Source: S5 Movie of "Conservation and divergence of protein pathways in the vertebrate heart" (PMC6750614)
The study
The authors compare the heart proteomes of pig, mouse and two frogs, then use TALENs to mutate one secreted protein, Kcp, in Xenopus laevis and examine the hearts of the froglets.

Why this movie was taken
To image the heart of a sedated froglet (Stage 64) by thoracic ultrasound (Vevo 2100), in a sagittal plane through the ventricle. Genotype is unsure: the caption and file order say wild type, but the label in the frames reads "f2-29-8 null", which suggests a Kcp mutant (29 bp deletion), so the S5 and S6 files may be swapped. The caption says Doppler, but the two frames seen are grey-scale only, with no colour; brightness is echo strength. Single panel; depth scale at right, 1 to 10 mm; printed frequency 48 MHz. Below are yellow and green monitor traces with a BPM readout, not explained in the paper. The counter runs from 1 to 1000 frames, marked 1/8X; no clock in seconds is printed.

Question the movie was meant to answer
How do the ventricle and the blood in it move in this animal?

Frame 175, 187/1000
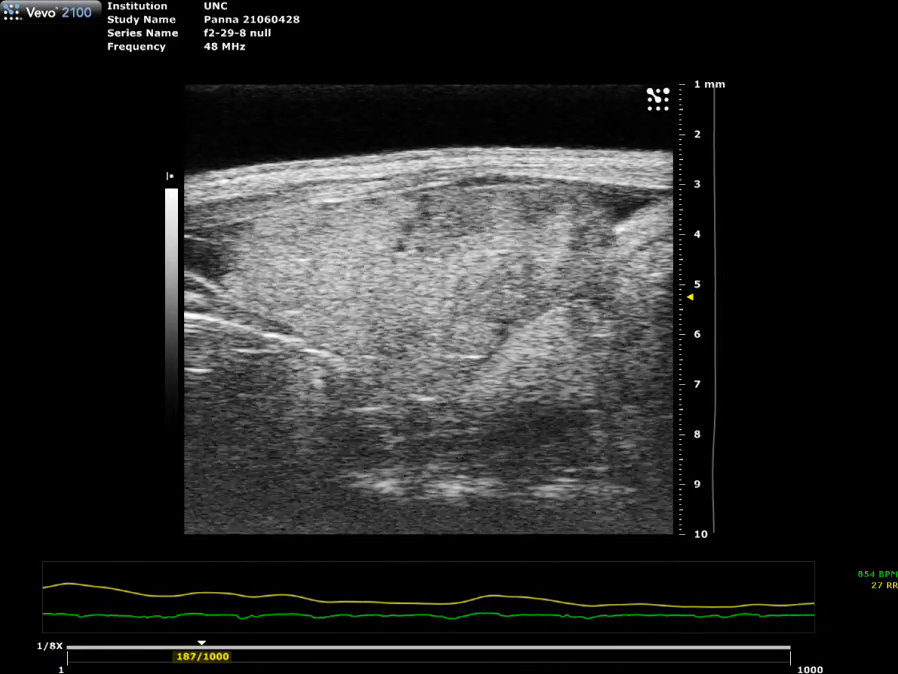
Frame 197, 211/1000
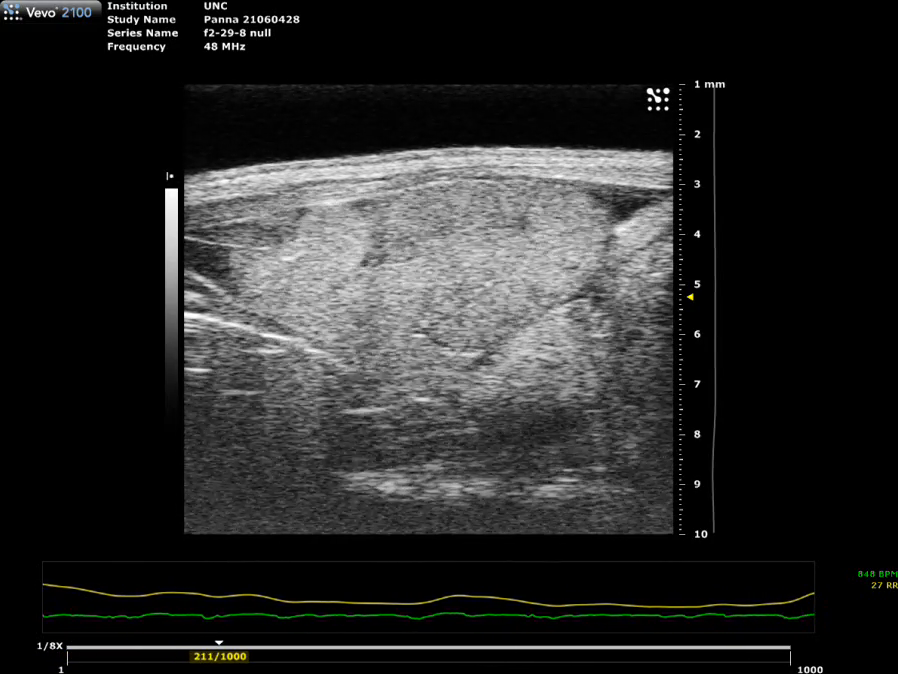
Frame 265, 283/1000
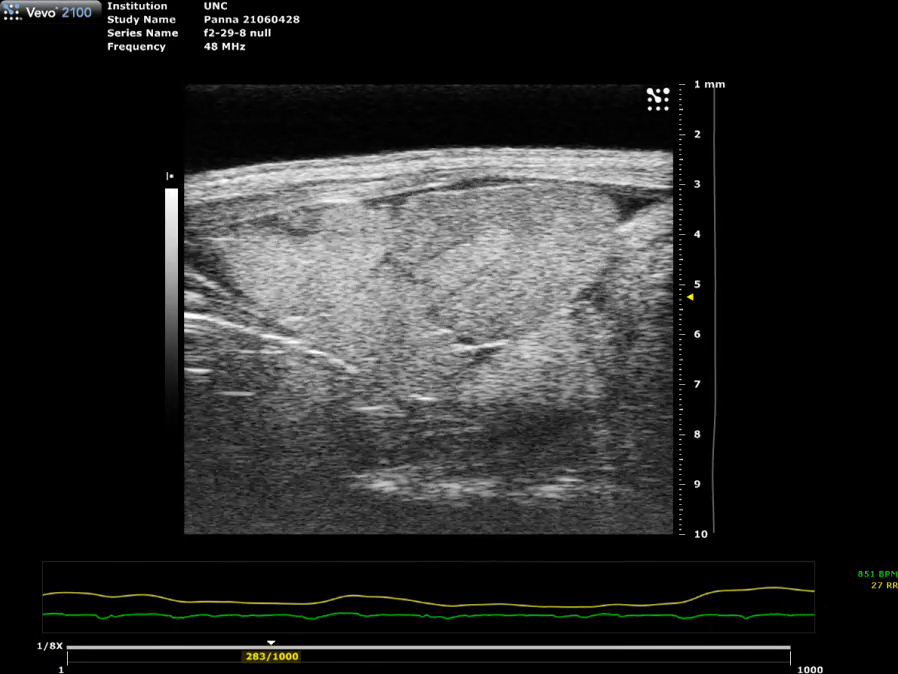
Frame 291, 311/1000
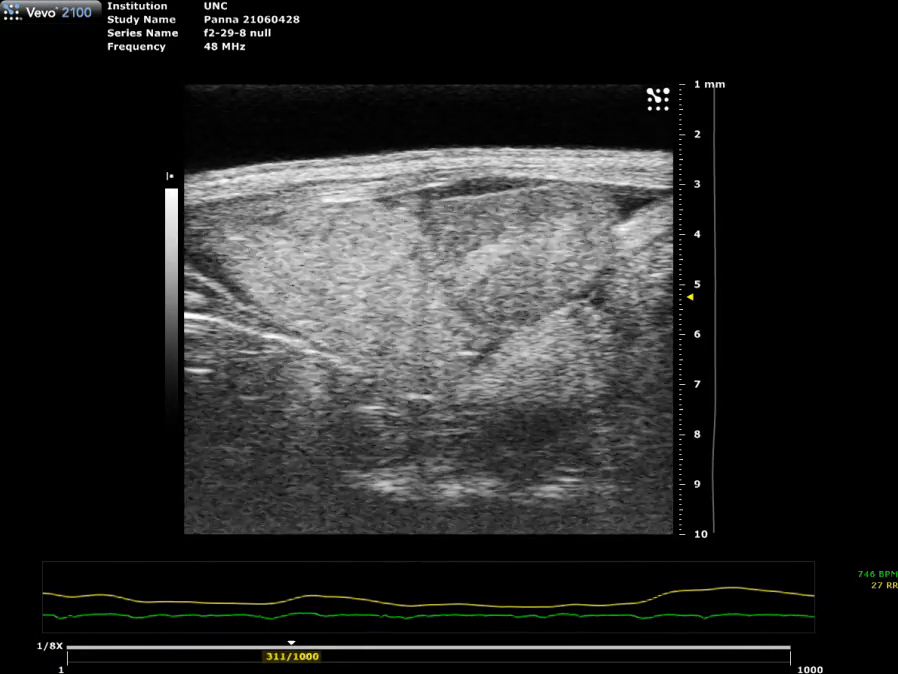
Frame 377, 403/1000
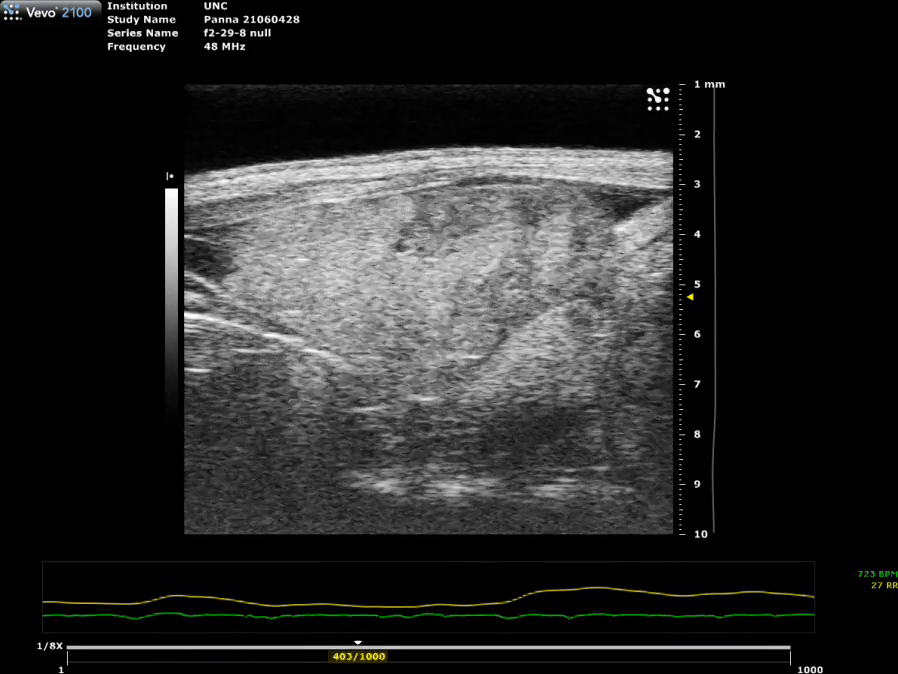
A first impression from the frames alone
Refilling follows the same path each beat: a central corridor, then a bright column at the far end. Seen: during slow refilling (frames 161-175, 374-377, 561-571, 774-781) brightness first occupies the central band from the atrial side. A separate bright column then stands near the far end and reaches toward the chest wall, while dark tissue remains between it and the base. The front muscle near the base and the deep patch fill later. The column recurs in nearly the same place in all four refillings, although its contrast differs between beats. Established: the frog ventricle is a trabecular sponge, and incompletely mixed atrial streams are known in amphibians. Inference: permanent clefts between trabecular sheets may form preferred channels carrying early blood to the far end before the side spaces. Such channels could help keep blood streams apart, which this movie cannot test.

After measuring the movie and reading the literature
Frog ventricle refills centre first, sides later
In one sedated froglet, all four complete refillings of the heart's single pumping chamber ran in the same order: the edge of a central passage and a branch at its far end brightened with blood first, and most of the surrounding muscular sponge later.

What could not be tested comes first. Atrial contraction was not timed beat by beat, there is no ECG or printed time, and one animal shows the pattern.

The frog heart has one ventricle with a spongy wall, and here blood looks brighter than emptied muscle. In 4 of 4 complete refillings the corridor edge, the junction and mid-column brighten at least 19 frames before the measured front, deep and rim muscle. The maps agree closely between beats (r = 0.936-0.950; median SD 1.9 file frames against a spatial SD of 14.2). Speckle gives independent support: at +28 the correlation is 0.22 in the corridor and 0.28 in mid-column, but 0.72 deep and 0.85 at the rim.

Several measurements narrow this. The column top leads the front muscle near the base by only 3.4-4.0 frames, and the two have similar speckle correlation. The corridor centre keeps bright blood and cannot be timed. Threshold times along the corridor run opposite to travel from the atrium in 4 of 4 beats. Inward motion was tracked in the throat early in all four beats, but not inside the corridor. So place and order are confirmed; travel from the atrial side is not.

The simplest explanation is an open central lumen with a far-end recess that fills before the sponge. The paper's sections show such a lumen, and the junction is last to empty. Atrial contraction probably drives the second stage: median base motion rises from about 1.6 to 4-7 px per 4 frames from +48, as the sponge fills. Against that, half-rise times have one peak, and the atrial-wall window speeds up only from +56, so the base may simply be pushed by filling. Late times at the rim and deep patch are partly displacement. Clefts between trabecular sheets remain possible for the column; separation of blood streams was not tested.

Generality is unknown. The one comparable movie, S6, shows no column (0 of 1; r = 0.73), though its contrast is low. S1 and S2 cannot test it. Frame labels read null for S5 and het for S6, against the captions, so this may be a valve mutant.

The source paper does not report filling order. The nearest paper opened, on axolotl, shows central sheets and incomplete mixing but no filling map in the passages read. Biphasic filling is known in fish and a larger atrial share in ectotherms is stated elsewhere. What is left as new is the spatial order in one frog ventricle.

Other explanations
1. Fixed clefts between trabecular sheets act as preferred channels (first reader). For: column in the same place in 4 of 4 refillings; sheets are described in amphibian ventricles. Against: the main lumen explains the corridor; no sheet edges are resolved; the column widens both ways. Remains possible for the column. About 0.2.

2. Tissue or plane motion brings other muscle under fixed pixels. For: base and muscle move several px per 4 frames after +48, and muscle tracking fails after about +60, so late times are partly displacement or untestable. Against for the early phase: front and deep muscle shift at most about 1.2 px per 4 frames (base about 1.6) up to +40, and deep and rim keep high speckle correlation. Through-plane motion cannot be excluded. About 0.07 as main cause of the early pattern.

3. Acoustic enhancement or shadow along the beam. For: column and beam are near vertical; some echo below the ventricle changes late. Against: the column grows outwards from its middle, its cap fills last, and it loses speckle locally. About 0.02.

4. Second stage is passive: the sponge relaxes or fills later without an atrial push. For: single-peaked half-rise times, atrial-wall window lagging the base. Against: abrupt rise of front and deep traces near the visible shrinking of the atrium. About 0.3; it shares the lumen-first part of the best explanation.

5. Abnormal filling from a diseased valve or enlarged lumen in a Kcp null. For: the label reads null; in the one null section of Fig 6G the lumen looks larger. Untestable: one animal, no wild type in this plane. It can coexist with the others.

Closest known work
Nearest, opened: PMC9705478, axolotl micro-echocardiography. Same: amphibian sponge ventricle, echogenic nucleated-cell blood, central sheets, incomplete mixing by contrast injection; also a Xenopus section, and citations of anuran streaming by X-ray contrast and fluorescence (those works not opened). Differs: contrast read in the outflow arches; no map of filling order within the ventricle in the passages read.

PMC9635730 (opened), salmon Doppler. Same: early then atrial filling in a ventricle with a spongy layer. Differs: speed at the valve, no spatial order.

PMC3673951 (opened), lizard and snake hearts. Same: parallel trabecular sheets, stated for most formed fish, amphibian and reptile hearts; larger atrial share of filling in ectotherms. Differs: anatomy, no filling map.

Abstracts only: PMC5307353 (Xenopus OCT), PMC5570274 (axolotl MRI).

Left as new: a repeated spatial order of refilling inside one frog ventricle, with an early far-end branch. None was found in the open literature searched; older anuran work is largely outside it.

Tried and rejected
- Speckle velocity inside corridor and column: lost by decorrelation; no velocity claimed. Dark muscle and base track well until about +60, then the series jumps.
- Travel along the corridor: threshold times run the opposite way at 100-140 px in 4 of 4 beats; travel from the atrial side not claimed.
- Two separate filling peaks in the half-rise histogram: not found.
- Filling as reversal of emptying: rho only -0.21.
- First wall-motion series failed on a software argument and was redone.
- Conversion to seconds: no clock printed; the BPM readout does not match the visible beat.
- S1 and S2 as controls: other imaging mode, small heart.
- Not run: beat-by-beat atrial onset; a test of whether a column would be detectable at S6 contrast.

